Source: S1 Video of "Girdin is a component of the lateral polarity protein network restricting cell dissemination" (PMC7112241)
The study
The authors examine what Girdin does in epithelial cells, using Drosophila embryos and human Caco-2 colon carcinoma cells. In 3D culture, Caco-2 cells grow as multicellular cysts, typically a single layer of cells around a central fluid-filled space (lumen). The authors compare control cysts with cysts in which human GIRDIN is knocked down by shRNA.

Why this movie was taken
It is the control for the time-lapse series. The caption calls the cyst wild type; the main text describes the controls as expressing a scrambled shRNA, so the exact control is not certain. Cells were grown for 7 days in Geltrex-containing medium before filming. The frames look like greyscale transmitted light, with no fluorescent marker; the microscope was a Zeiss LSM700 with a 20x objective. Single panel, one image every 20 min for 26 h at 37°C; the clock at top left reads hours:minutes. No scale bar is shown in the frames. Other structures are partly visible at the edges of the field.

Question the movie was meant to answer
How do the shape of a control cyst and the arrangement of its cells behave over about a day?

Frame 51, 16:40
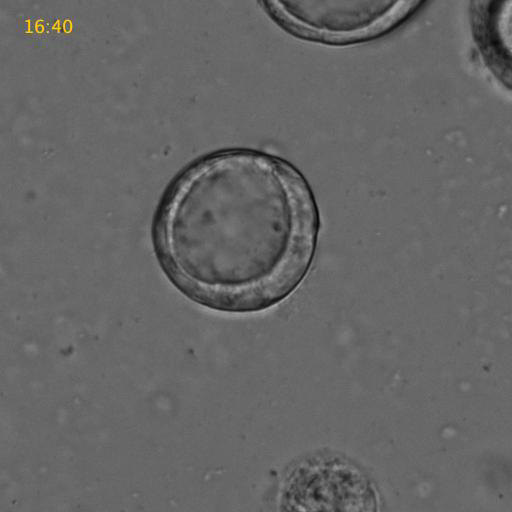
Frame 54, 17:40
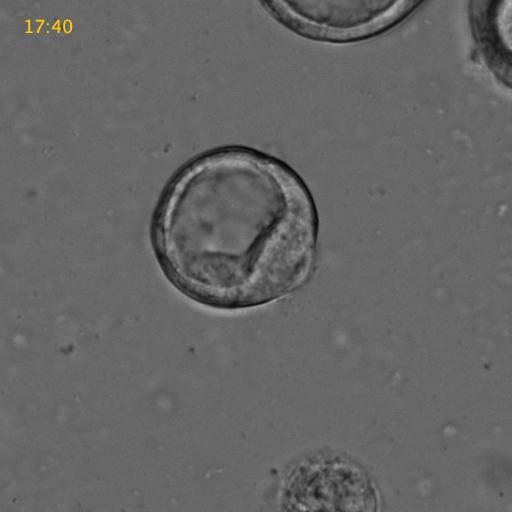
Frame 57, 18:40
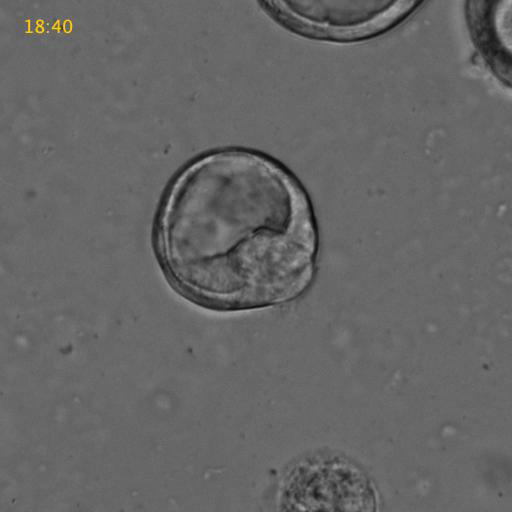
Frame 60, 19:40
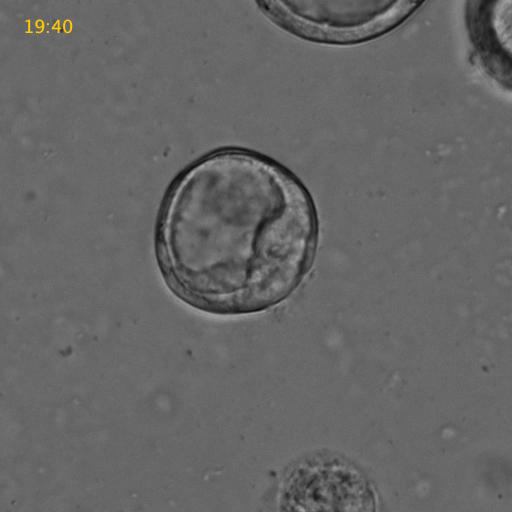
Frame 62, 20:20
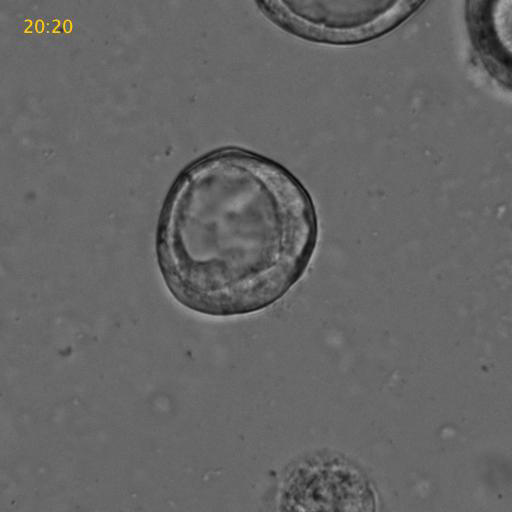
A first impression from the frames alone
Very large reversible inward fold fills much of the lumen section with almost no change in the outer outline. Frames: between 17:00 and 17:40 a smooth ring-like wall becomes a thick mass with a deep apical cusp. By 18:40 a mound and a granular patch occupy a large share of the lumen section, and by 20:40-21:20 a nearly round lumen is back. The outer outline stays close to constant. A fine arc resembling the former apical border continues beneath the granular patch. Established knowledge: epithelial shells can buckle under contraction or altered pressure. Inference: this could be a dimple or invaginated cap lying partly above or below the focal plane, a snap-through-like fold that reopens, instead of local cell heightening. A large reversible invagination is unexpected in a control cyst described as a simple monolayer around a lumen.

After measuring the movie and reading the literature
Part of a cyst wall thickens, then relaxes
In a hollow ball of human gut cells, one side of the wall doubled in thickness within about an hour and bulged into the cavity while the far side became thinner, and about three hours later the wall was smooth again.

The central cyst in S1 Video really does change shape as described, once on this scale. At 17:00 its wall is a smooth ring. Forty minutes later the lower-right wall forms a steep mound with a dark apical cusp; it stays large until about 19:40 and has flattened by 20:40-21:20. The wall there goes from 29 px to almost 60 and back to 30. The outer section stays within about 1.5%, then drops about 2.5%. Saturation, drift and repeated frames do not explain it.

Two parts of the first description need correction. The mound and granular veil remove about a quarter to a third of the clear lumen section, not most of it. And the basal side is not drawn inward: it bulges outward by 6-12 px beside the mound, with one small notch. An inward fold of the whole sheet is not what this plane shows, although an overhanging cap out of focus could account for the veil.

The informative detail is on the far side. The cyst had two smaller events earlier, at the left and the top. In 3 of 3 events the wall opposite the mound became thinner, by 26%, 12% and 24%, and 12 of 15 sectors in the far half thinned. Three sectors went the other way, the second event is weak, and the third recovered late. The negative coupling is strong in the large event (1 of 52 other windows as low) but is also present over the whole movie. In one neighbouring cyst a mound rose as the wall beside it went from 17 to 11 and back to 17 px. Wall texture shows no rigid rotation.

No test of cause was possible: no marker, one plane, one image every 20 min, no perturbation. The reading I prefer, that a patch of many cells contracts, becomes tall and stretches wall elsewhere, is an inference. Local crowding or rearrangement of cells is the main rival.

The source paper knows the event. Fig 5A shows this cyst with its mound and after recovery, and the text speaks of cell-cell rearrangements that resolve. The passages read give no wall thickness, far-side thinning or contraction. The three knockdown movies lack a clear lumen and cannot test it.

The nearest mechanism I opened is OptoShroom3, where imposed apical constriction reversibly makes cell groups taller and narrows organoid lumens. What may be new is only the spontaneous recurrence and far-side thinning, in one cyst and partly a second. Stacks with membrane and myosin markers would decide.

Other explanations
1. Cell-cell rearrangement: cells pile up or intercalate, then spread (the source paper's wording); about 28%. For: stated by the authors, granular mass, extensions in the same cyst, incomplete far-side thinning. Against: far-side thinning in 3 of 3 events fits pull better. Not exclusive; cells cannot be tracked.
2. True invaginated cap or snap-through dimple (first reader); about 8%. For: cusp, veil, residual arc. Against: basal edge bulges out; no in-plane cleft; rise and reopening each take about an hour; outer area does not fall beforehand. Out of plane it is not excluded.
3. A permanent thick lobe rolling through the plane; about 4%. For: lower right is the thicker side before and after. Against: no rigid rotation; same place before and after.
4. Mitosis, death or extrusion as the full cause; about 4%. For: extensions at frames 48 and 74, debris by the neighbour's mound after frame 25. Against: no ejected cell at this mound; size.
5. Focus, drift or display artefact; about 1%.

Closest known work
Nearest for the event: PMC7112241 (opened): the same event, described as rearrangements that resolve; not measured.
Nearest for the mechanism: PMC9474505, OptoShroom3 (passages opened): light-induced apical constriction of MDCK cell groups is reversible, makes cells about 10% taller at stable basal area and displaces neighbours; in optic vesicle organoids the wall thickens about 14% and lumen diameter falls about 9%. Differs: imposed, milder, not Caco-2 cysts.
PMC7903752 (passages opened): pancreas and cholangiocarcinoma organoids show spontaneous size oscillation and luminal constriction; the oscillations are whole-organoid collapse, not a local event at near-constant outline.
PMC7954791 (opened, one passage): unbalanced junction tension gives mixed small and large cells in a knockout sheet; not a spontaneous reversible event.
PMC6398478 (opened, abstract passage): contraction detaches curved monolayers from a tube; here the basal edge does not retreat.
PMC8896829, PMC11999871: abstracts in search results only; not opened.
Left as new: the measured far-side thinning and its recurrence without imposed constriction.

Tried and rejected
Rigid rotation by wall texture: none, with a working synthetic control. Duplicates, saturation, drift: no problem. Automatic lumen contour: failed in fr 57 and partly elsewhere; hand tracing used for clear lumen. Snap-through after deflation: outer area does not fall first. Strict claim that the whole rest of the wall thins: rejected, 3 of 15 far sectors thickened. Event-specific coupling: only partly supported, since 1 of 52 overlapping control windows was as negative, yet the whole-movie rho is -0.55. Small falls in outer area after events (about 2-7%): three events, one cyst, not claimed. Knockdown movies as comparison: unusable. Volumes cannot be computed from one plane.

